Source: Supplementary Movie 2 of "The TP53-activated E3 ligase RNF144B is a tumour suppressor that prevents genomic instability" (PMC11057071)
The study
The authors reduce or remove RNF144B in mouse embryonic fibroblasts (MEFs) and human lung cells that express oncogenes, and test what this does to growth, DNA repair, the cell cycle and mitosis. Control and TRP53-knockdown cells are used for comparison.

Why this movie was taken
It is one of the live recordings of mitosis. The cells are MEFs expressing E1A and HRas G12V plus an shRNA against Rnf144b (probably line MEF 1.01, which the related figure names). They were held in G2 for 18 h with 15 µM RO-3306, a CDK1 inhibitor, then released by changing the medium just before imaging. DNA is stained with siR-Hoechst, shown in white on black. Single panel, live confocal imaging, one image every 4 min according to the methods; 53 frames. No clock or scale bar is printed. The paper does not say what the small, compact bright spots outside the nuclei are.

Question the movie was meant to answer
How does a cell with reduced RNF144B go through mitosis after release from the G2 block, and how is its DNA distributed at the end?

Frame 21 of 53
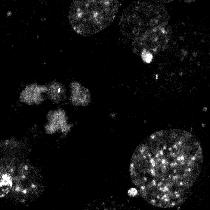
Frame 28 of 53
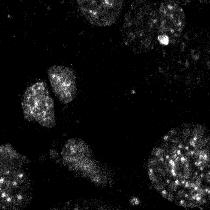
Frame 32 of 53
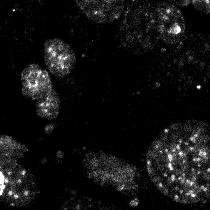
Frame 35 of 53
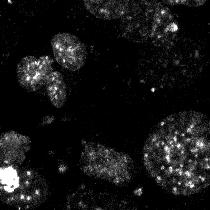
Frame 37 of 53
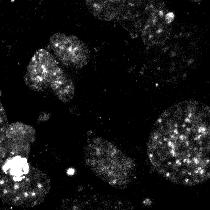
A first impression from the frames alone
The fourth set appears to change partner: it abuts the right set, stays linked to the left, then joins the left and re-emerges. From frame 20 the left upper set has a pointed tail aimed at where the fourth mass appears. At frames 23-24 the fourth mass abuts the right set. At 26 a thin bridge-like edge reaches the left set, and at 27 the left nucleus is suddenly wider and the mass is gone. A small lobe then emerges from the left nucleus by 30-32. A chromatin bridge from unseparated sisters could have pulled the mass into the left nucleus while envelopes were forming, making a joined, dumbbell-like nucleus instead of four clean products. Overlap and sliding of two separate nuclei would look similar in one section.

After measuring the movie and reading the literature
Fourth DNA mass probably ends beside left sister
In one mouse cell that split its DNA four ways, the small fourth portion touched both upper neighbours and probably ended as a lobe or closely pressed nucleus beside the left one, but this DNA-only recording cannot show whether a thread joined them or whether they share one nucleus.

When a cell pulls its chromosomes to four poles, some sister chromosomes may stay attached across two sets. The first reader proposed that a small fourth set touched the right set, was drawn into the left by such a link, and came out again as a lobe.

The deciding tests, a z-stack and an envelope or membrane marker, do not exist for this recording. The one link test available went against a tether. At frames 23-24 the left and fourth masses lie 2.6 pixels apart with a saddle of 33-35; the right set, 2-3 pixels from its neighbours at frame 27, gives 35-36. Blur is enough.

What is seen, in one cell, is this. At frame 20 the left set has a pointed tail, and at 21 the fourth set appears in line with it. For frames 22-26, about 16 minutes, it touches the right set more strongly than the left. At 27 the left mass has widened from 672 to 1035 pixels and the right stands free. From 30 a lobe projects from the left nucleus. Frames run smoothly without splices.

Whether the fourth set moved into the left mass is inferred. Growth from frame 24 to 27 fits that better: left plus fourth grew 1.31-1.39-fold, the lower set 1.24-1.38-fold, whereas right plus fourth would have shrunk to 0.95-0.96. But between 26 and 27 the loss on the right accounts for only 31% of the left's gain in area and 22% in signal. Depth changes are plain, since the fourth set itself appeared from another plane and the upper total jumps at 31. I put about 60% on the fourth set ending beside the left.

The end state is open. A groove, and contact moving from end-on to side-on, suit two overlapping nuclei. A bright border suits a joined one, but left and right nuclei give equally bright borders once pressed together.

Of three multipolar divisions on film, two show joined or adjoining sets and one separates; the exact path is seen once. Movie 1 has one loosely similar event. There is no control-hairpin movie, so nothing here points to RNF144B.

The authors' caption already says the cell makes four daughters, two with apparent incomplete cytokinesis. Figs 4, 5 and S6 do not show the fourth set's path. Incomplete multipolar divisions giving binucleated cells are in print, as are unseparated sisters in multipolar anaphase. What remains is the path of one DNA set in one cell: real movement, ordinary in kind, with bridge capture and nuclear joining unproven.

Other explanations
(1) Two separate nuclei in one cytoplasm, overlapping or sliding (compatible with F ending beside L): about 50% for the end state. For: contact end-on at frame 32, side-on at 33-37; groove troughs 45-58 at 32-36; R also presses in later. Against: L-lobe troughs stay above the L-R trough of 21 at frame 32, though pressed L-R reaches 56 at frame 48, so this does not decide it.
(2) F stayed with R or left the plane, and L's widening and the lobe came from another depth: about 25%. For: bookkeeping shortfall, 159k to 189k jump, stronger F-R contact. Against: R27/(R+F)24 is 0.95 while other sets grew; residue lies on L's side.
(3) Budding of L itself: about 10%. It leaves F unexplained.
(4) Splice, drift or display artefact: under 3%.

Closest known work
Nearest outside paper: PMC5355243 (opened). Live imaging of asbestos-treated human cells; names "incomplete multipolar mitoses" as an origin of binucleated daughters. Same class of outcome; differs in cause and species, with no path of DNA sets in the passages read. What is left as new is only the path of one DNA set in one cell.
PMC11057071 (source, opened): same cell, outcome in the caption.
PMC6721694 (opened): cites Hurwitz and Sasaki (not opened) for chromatin bridges retracting separated HeLa cells into a binucleate cell; proposed mechanism, different treatment.
PMC2289843 (opened): some sister chromatids stay unseparated in multipolar anaphase; makes a tether plausible, no rejoining in passages read.
PMC9957731 (opened): daughter nuclei fail to separate and fuse in polyploid giant cancer cells.
PMC2851613 (abstract only): nuclear buds from chromatin bridges.

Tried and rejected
- L-F saddle as proof of a link: rejected; pairs 2-3 px apart give the same 33-36.
- Direct transfer by signal conservation at 26-27: not met, 22-31% accounted for.
- Border brightness as a continuity test: L-R was 0.22-0.48 at frames 29-37 but 0.74-1.33 once pressed together (41-51), overlapping L-lobe at 0.89 and above; does not discriminate. Automatic splits failed at 39-40, and some borders missed the visible neck.
- My earlier wording that F stayed linked to L throughout: withdrawn. At 22-26 F is closer to R.
- Searches found no identical sequence; limited, not proof of absence.

